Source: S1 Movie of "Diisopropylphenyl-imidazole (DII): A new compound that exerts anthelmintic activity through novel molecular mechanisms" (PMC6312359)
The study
The authors test new imidazole-derived compounds on the nematode Caenorhabditis elegans, as a model for parasitic roundworms. They follow up one of them, diisopropylphenyl-imidazole (DII), on adults, larvae and eggs.

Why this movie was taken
It is the no-drug control of an egg test; a companion movie shows eggs with 600 µM DII. Gravid worms were dissolved with alkaline hypochlorite, and the eggs were isolated with sucrose and seeded on NGM agar plates. The strain is not stated for this movie, probably wild-type N2; whether the control plate contained the DMSO vehicle is also not stated. Single panel, greyscale transmitted light, low magnification, no fluorescent marker. The small dark ovals scattered over the field in the first frame are the eggs. The methods say eggs were video-recorded for 12 h; the 147 frames probably cover this period (about 5 min apart if so), but no clock or scale bar is printed and the frame interval is not given.

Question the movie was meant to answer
Without drug, what happens to the isolated eggs during the recording, do they hatch or not, and when?

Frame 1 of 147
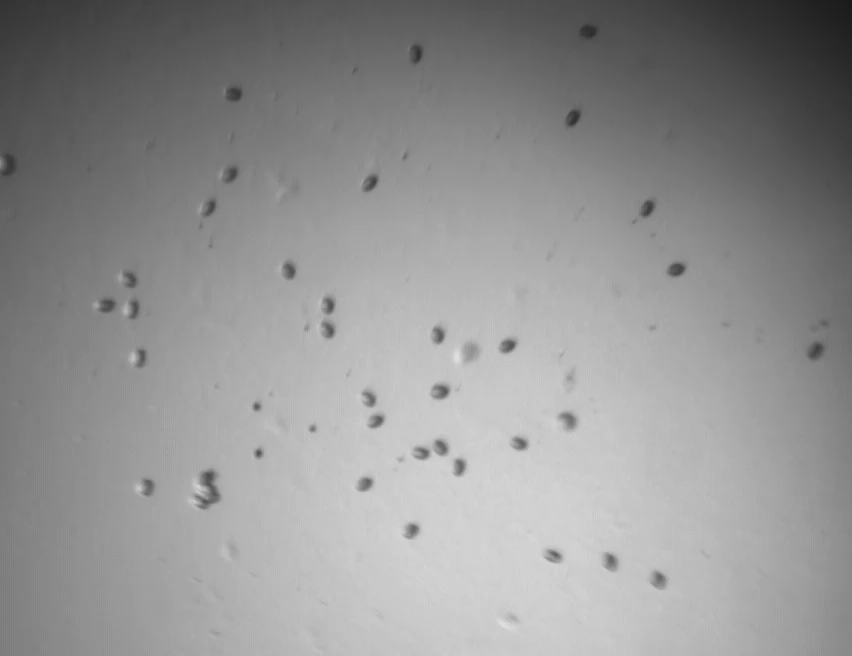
Each small oval is a C. elegans embryo developing inside its own eggshell, a self-contained system that runs on maternal yolk and needs no food until it hatches. The chitin-containing, layered shell and the permeability barrier beneath it let an embryo survive the hypochlorite that dissolved its mother, and the same barrier limits which drugs can get in. In other work, embryos divide, gastrulate, elongate and fold, begin twitching once body-wall muscle works, and finally breach the shell as first-stage (L1) larvae, roughly 14 hours after fertilization near 20 °C. Bleaching gravid worms releases embryos of mixed ages, so hatching should be staggered. This untreated plate sets the baseline of how many embryos hatch and when, against which DII can be judged.

At the start, the roughly three dozen embryos all appear to be still enclosed, mostly single with one small clump, and no larva is visible on the agar. Their dense, compact bodies fill the shells, as expected of intact embryos, but a still frame cannot prove they are alive. Several show a pale notch or stripe, perhaps the gap between the folds of an elongating embryo; at this magnification, shading by oblique light could look the same, so I would not assign stages.

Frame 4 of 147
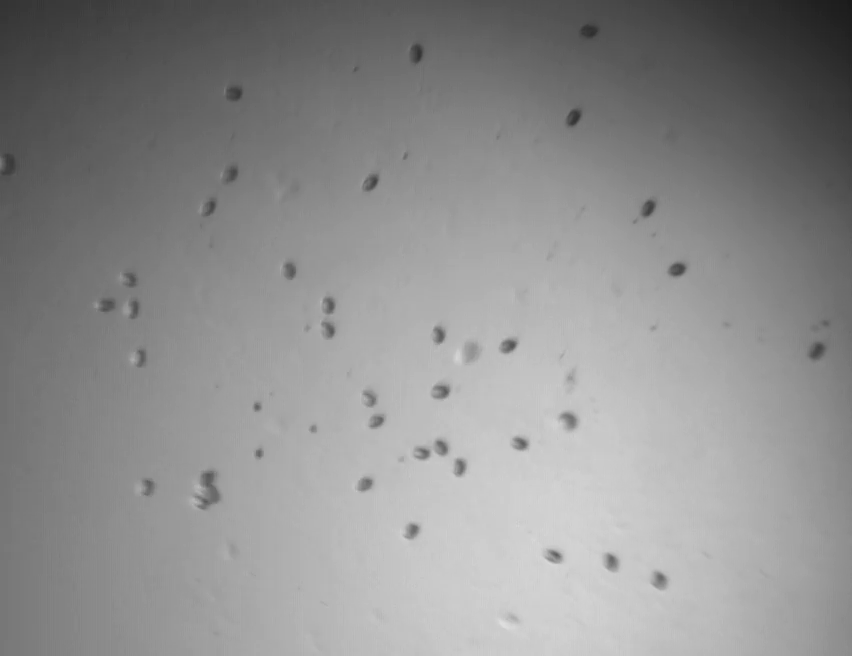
The embryos all remain enclosed over this short interval: none has left its shell and no larva has appeared on the agar. If frames are about 5 minutes apart, only some 15 minutes have passed, a small part of embryogenesis, so an unchanged outline does not mean arrest. Cell division, cell movements or early muscle twitching could all be under way inside a rigid shell that keeps its shape and cannot be resolved here.

The pale notches stay essentially the same in each embryo, giving no sign of a body rolling or shifting inside its shell. Many embryos on one side of the field share a pale edge facing the same way, which favours oblique light over body folds for those, so the notches remain poor evidence of stage. Viability is still unproven; hatching will be the clear test.

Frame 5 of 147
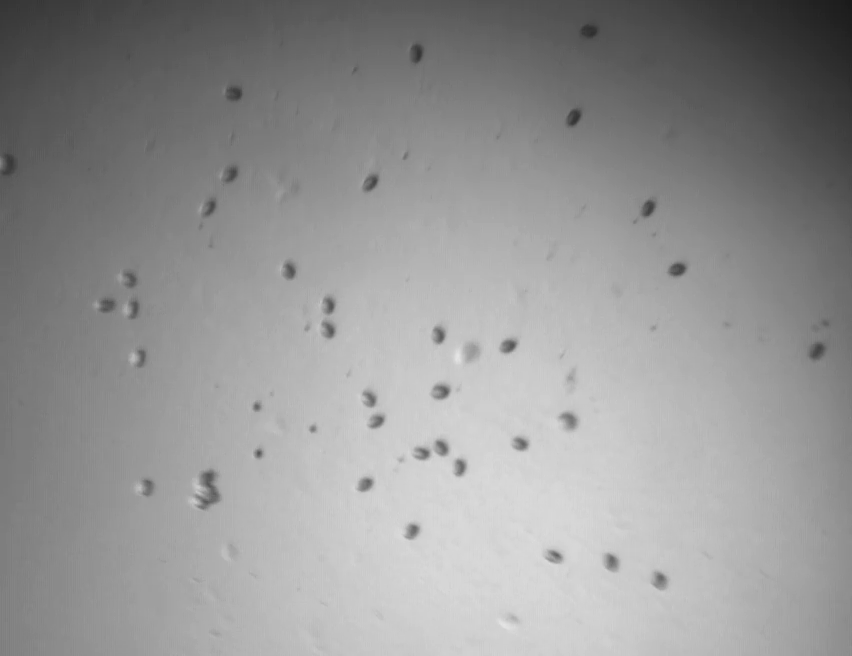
The embryos are all still enclosed one frame later: each keeps its place and outline, including those in the clump, and no larva lies on the agar. That fits embryos that have not yet reached hatching. In other work, a late embryo breaks out only after its muscles work, its cuticle is made and enzymes have probably weakened the shell from inside, so several minutes without an exit says little about health.

The pale stripes inside several embryos, such as the group of three near the centre, look a little crisper, but the whole image sharpened at the same time, so I would not read this as folding or twitching. Twitching takes seconds or less, and frames probably minutes apart would catch only scattered postures of a moving embryo. The unchanged interiors therefore neither show movement nor rule it out.

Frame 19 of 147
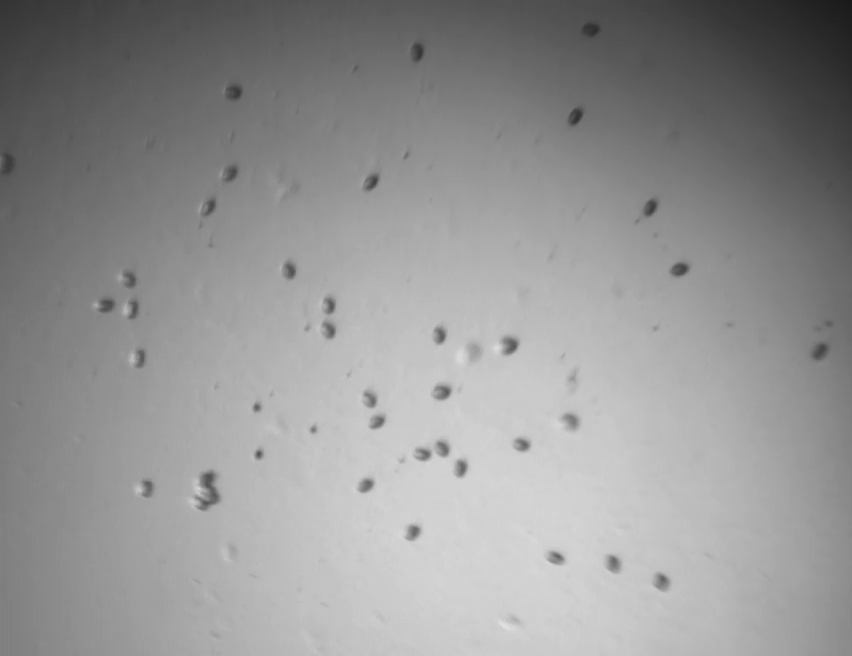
One embryo, right of centre beside the pale, round ghost-like patch, has changed abruptly and lastingly, while the others remain enclosed and none has hatched. Between frames 12 and 14 its compact oval became broader, with a bright margin on one side, and it has stayed that way. Its neighbours kept their appearance, so a general focus shift does not explain it. The embryo may be loosening or pressing out its shell before hatching, but the shell may also have tilted or lifted, or the liquid film around it may have changed how it bends light. No larval body protrudes, and a nearby egg has had a similar pale margin since the start without hatching, so I would not call this hatching yet.

If frames are about 5 minutes apart, roughly 90 minutes have passed since the start. Without a hatch, most embryos were probably not at the very end of development when recording began, though delayed or dead embryos would look the same so far.

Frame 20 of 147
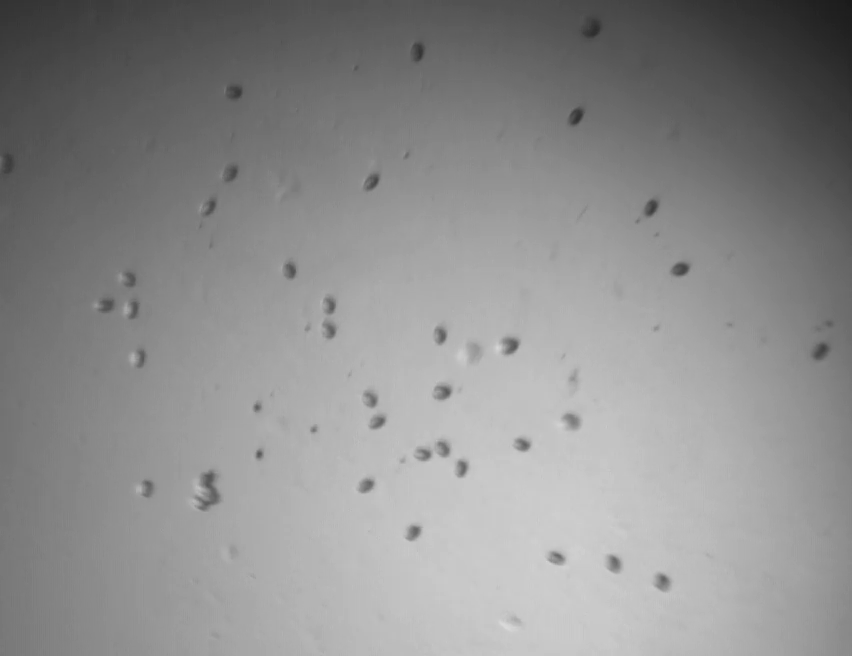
A second embryo, the one nearest the top edge toward the right, has now changed abruptly. Within one frame its compact oval became broader, rounder and softer, while its nearest neighbour stayed sharp, so a general focus shift does not explain it. The change resembles the earlier one beside the pale ghost-like patch, which persists without a larva emerging.

Two separate embryos switching in this way suggests sudden, local events rather than slow growth, since an intact shell holds an embryo's size nearly constant. One possibility is that the shell is yielding as the embryo nears hatching. Another is that the egg tipped or lifted, or that the liquid film around it changed as the agar took up water; a softer outline would fit that too. One frame cannot show whether this second change will last.

The other embryos remain enclosed and show no clear change, and no L1 larva is visible, so I still count no hatching.

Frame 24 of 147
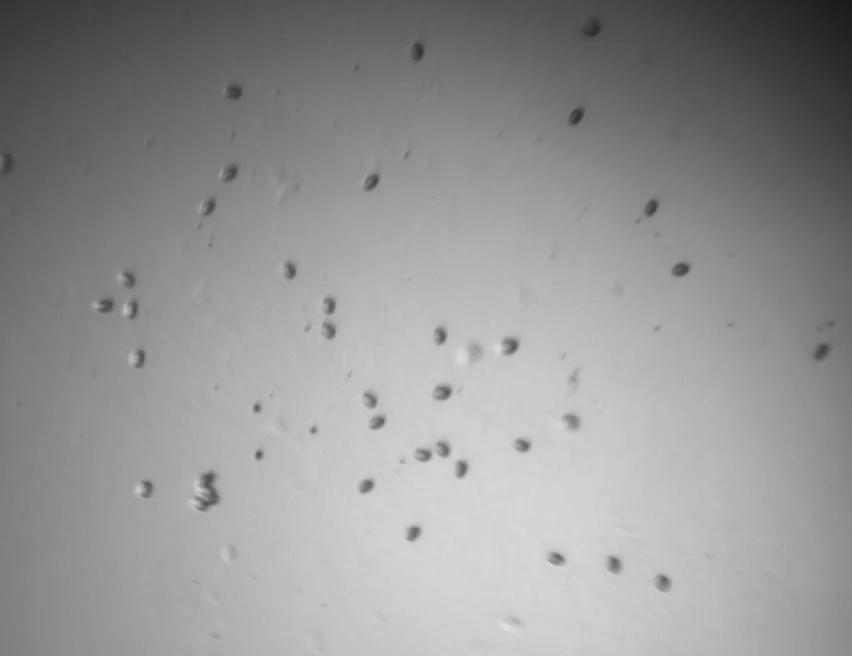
The embryos all stay enclosed over these four frames, and no L1 larva has appeared, so the count of hatched animals remains zero. The embryo nearest the top edge has kept its broad, soft outline since its sudden change, so that change was lasting, like the one beside the pale ghost-like patch. Neither embryo has progressed to an opening or a protruding body. In other work, an L1 usually wriggles free soon after the shell gives way, so a continued wait without further change makes a shell yielding at hatching less likely for both, and a tipped egg or altered liquid film more likely.

Faint marks on the agar surface have become easier to see across the field, which could mean the film is thinning or the focus is drifting. The slightly stronger shading in several embryos on the left is therefore not evidence of folding or movement. Development may be continuing inside the shells, but nothing here shows it yet.

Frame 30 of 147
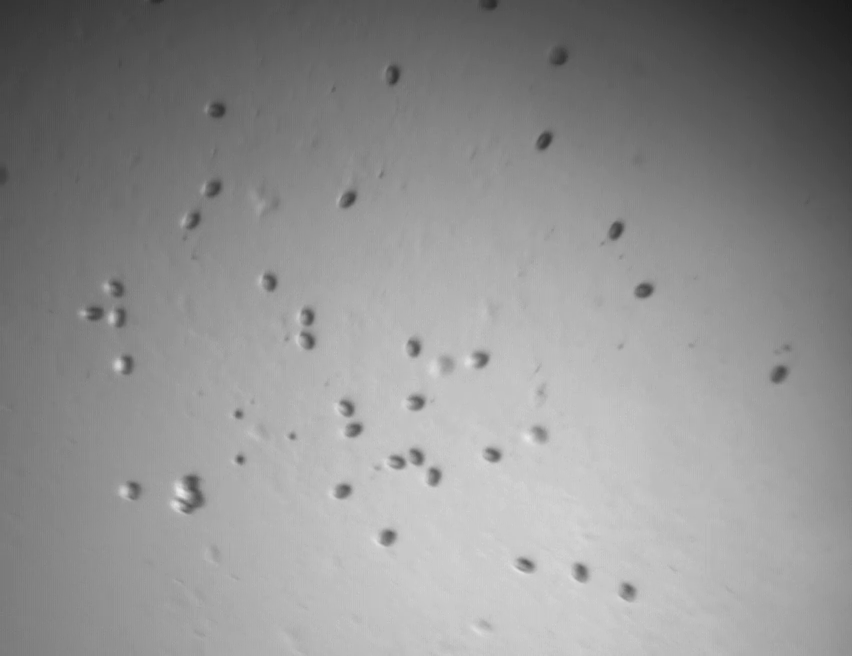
The embryos remain enclosed, and no L1 larva has appeared, so the hatched count is still zero. All of them changed position together between frames 27 and 28, then drifted slightly further. They kept their arrangement while their spacing shrank by about 3 percent, which points to a refocus, a zoom change or a shift in agar height rather than crawling or growth. The two embryos newly visible at the top edge were brought into view by this shift.

Pale stripes are now clearer in several embryos, including the central group. They could be gaps between body folds, but they sharpened with the field-wide change, so they do not show elongation or twitching. The embryo beside the ghost-like patch keeps its bright margin, if anything a little stronger after the shift, and shows no opening. A shell yielding at hatching would be expected to progress, so a tilted egg or altered liquid film remains more likely.

If frames are 5 minutes apart, nearly two and a half hours have passed without hatching. That is compatible with embryos still some way from completing development, but does not yet separate them from arrested ones.

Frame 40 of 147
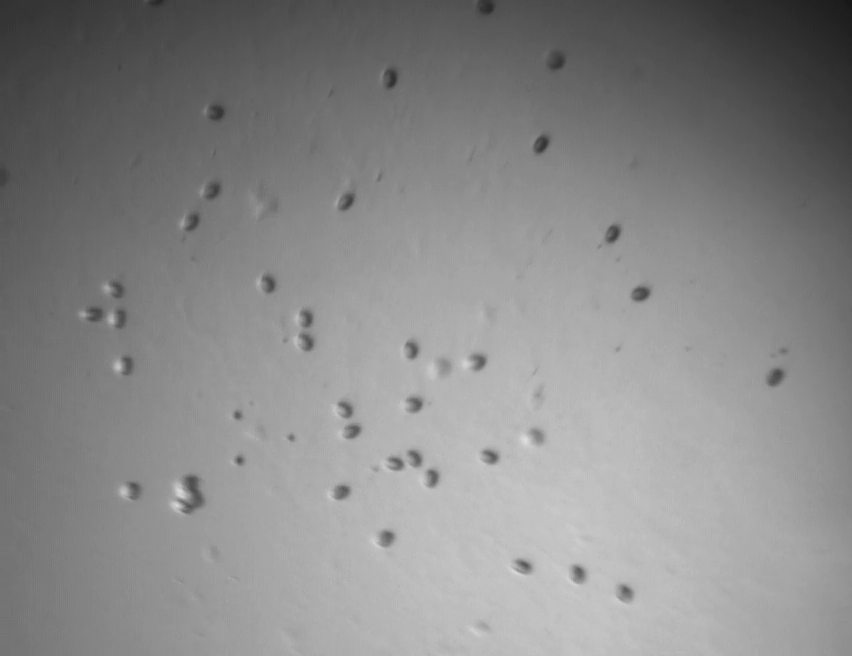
The embryos are all still inside their shells and no L1 larva has appeared, so the hatched count stays at zero, after a little over three hours if frames are 5 minutes apart. This is expected if the mothers were young and well fed: such worms usually lay eggs about 2 to 3 hours after fertilization, so bleaching frees mainly early embryos with many hours of development left. Older mothers can hold later embryos, but none here has reached hatching.

The embryos keep their outlines and pale stripes without a clear turn or change of shape, including the broad one near the top edge and the one beside the ghost-like patch, so neither development nor arrest can be read from them. They drift together, slowly and steadily, drawing slightly closer. A gradual shift like this fits agar losing water and shrinking or sinking, and passive eggs carried along with it, better than repeated refocusing.

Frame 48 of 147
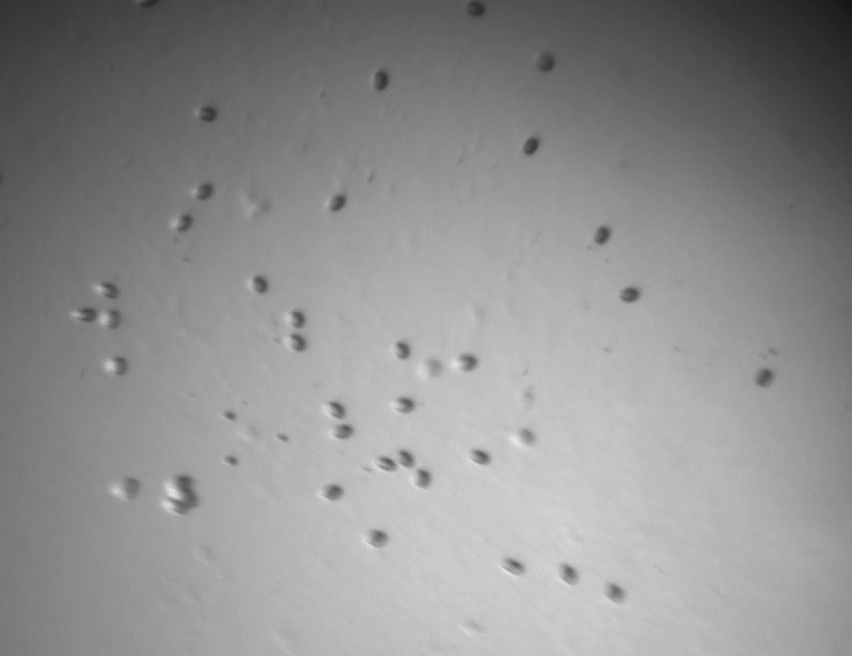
A third embryo, the single one beside the clump at the lower left, has now gone through the same abrupt change as the earlier two. Its compact, dark body became broader, paler and softer-edged between frames 43 and 45 and has stayed so, while the clump next to it kept its shape, so this is a local event. No larva protrudes or lies nearby, and I still count no hatching after roughly four hours, if frames are 5 minutes apart.

The three switches are widely spaced in time and none has led to an exit. That fits eggs tipping, or the liquid film around each one abruptly rearranging as the agar dries, better than the shell giving way at hatching. Swelling after damage to the shell or permeability barrier is another possibility, but internal detail is too poor to test it. The other embryos remain enclosed and drift together passively, with no clear sign of movement inside.

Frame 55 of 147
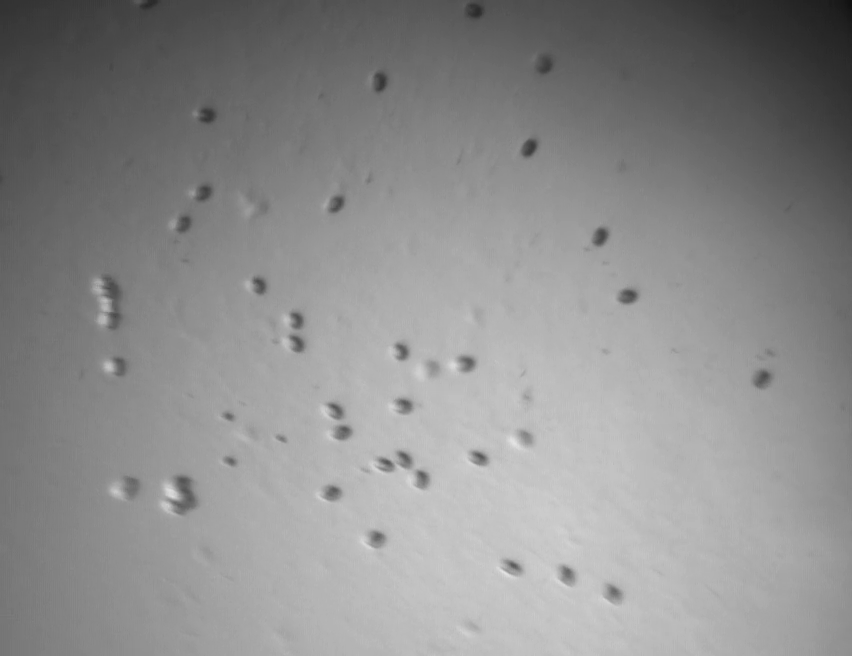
The first L1 has probably hatched, from the group of three at the left edge. The outermost egg is still a compact oval at frame 51, opens into a larger, V-shaped body at frame 52 and has left its place by frame 53, when the upper neighbour becomes broader with a thin, pale projection. The projection shortens, and by frame 55 the material lies in a lumpy column between the upper and lower eggs. A rigid shell holds an embryo's outline, so a body that bends at the egg's own site and then moves onto its neighbours fits a larva that has left its shell and is driven by its own body-wall muscle. Surface tension in a shrinking film could draw intact eggs together, but would not easily open one into a V.

I call it probable because no full-length larva is visible, and in other work a new L1 is about five times as long as an egg. No empty shell stands out where the egg lay.

The other embryos stay enclosed, including the three that broadened earlier, so about four and a half hours in, at 5 minutes per frame, hatching has not become general.

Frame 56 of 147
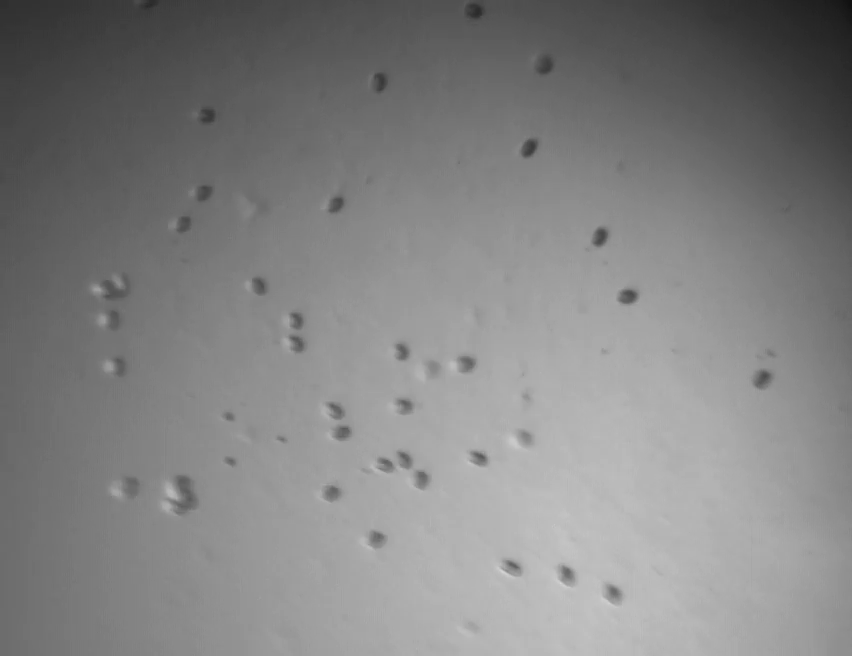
The probable first L1 keeps moving among the left-edge eggs, changing form in a way passive eggs are unlikely to. The lumpy column that joined the upper and lower eggs in the previous frame has gone. The lower egg is separate and compact again, and a narrow, curved lobe now lies against the far side of the upper egg. A shrinking film would tend to hold eggs together rather than part them again, whereas a newly hatched larva bending around its neighbours, driven by its own body-wall muscle, fits well. I still call it probable: no full-length body or empty shell can be made out, and a coiled larva could merge with the egg.

The other embryos remain enclosed and in place; their fainter stripes follow a general softening of the image. One early hatch among many unhatched embryos would fit the mixed ages released by bleaching.

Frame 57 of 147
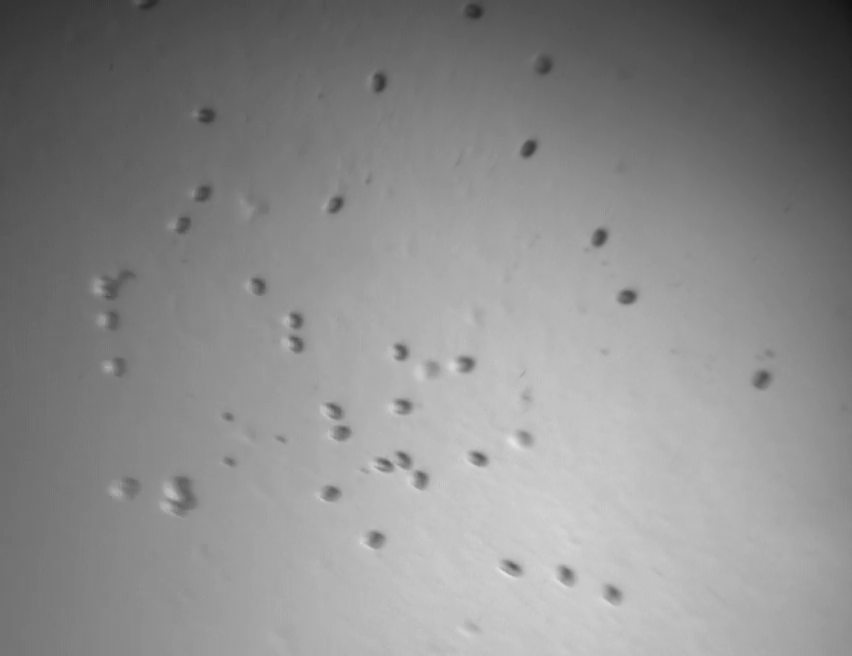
The probable L1 at the left edge has changed posture again, which strengthens the case for one hatched, moving larva. In the previous frame a curved lobe hugged the far side of the upper egg; now a thin, slightly wavy process reaches away from that egg onto bare agar, while the egg beside it looks lumpy, perhaps because the rest of the body is coiled against it. A slender shape that is redrawn from frame to frame is what a larva bending with its body-wall muscles would give, and a retreating liquid film would not readily push out such a process. It is still much shorter than a whole L1, and no empty shell can be made out, so hatching remains probable rather than proven.

The other embryos stay enclosed and in place. Their stripes look crisper, notably in the central group, but surface marks on the agar sharpened too, so this is focus rather than movement inside the shells.

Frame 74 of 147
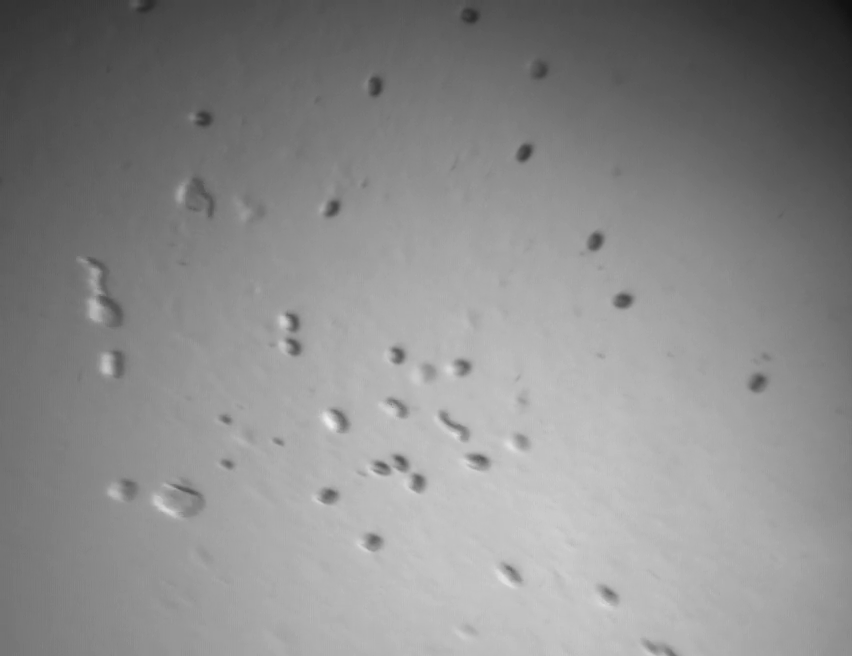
Hatching is now established: the control embryos are releasing mobile L1 larvae one after another. The middle egg of the lower-right row lengthens at frame 58, bends and coils at its own site, is a wavy larva at frame 62 and has left by frame 64. The single egg between the left-edge group and the central pairs rounds up at frame 59, is an elongated, bent body at 61 and leaves only a faint mark by 64. The lower egg of the upper-left pair opens into a bent body at frame 61, and the egg just above the central group becomes a curved, shape-changing body at 67. The pair left of that group turns lumpy at frame 72 and sends out a long body at 73, leaving one larger oval; a free larva now lies beside the central eggs. Such bending means body-wall muscle and its nerves are working. This burst began just under five hours in, if frames are 5 minutes apart.

Around the upper-left pair, at the left edge and in the lower-left clump, bodies curl or reach out; larvae probably share liquid films with eggs or shells there, which hides how many have hatched. The free larvae look only two and a half to three egg lengths long, short of the fivefold known from other work, probably because film and blur enlarge the eggs. Many embryos remain enclosed, as expected from mixed ages.

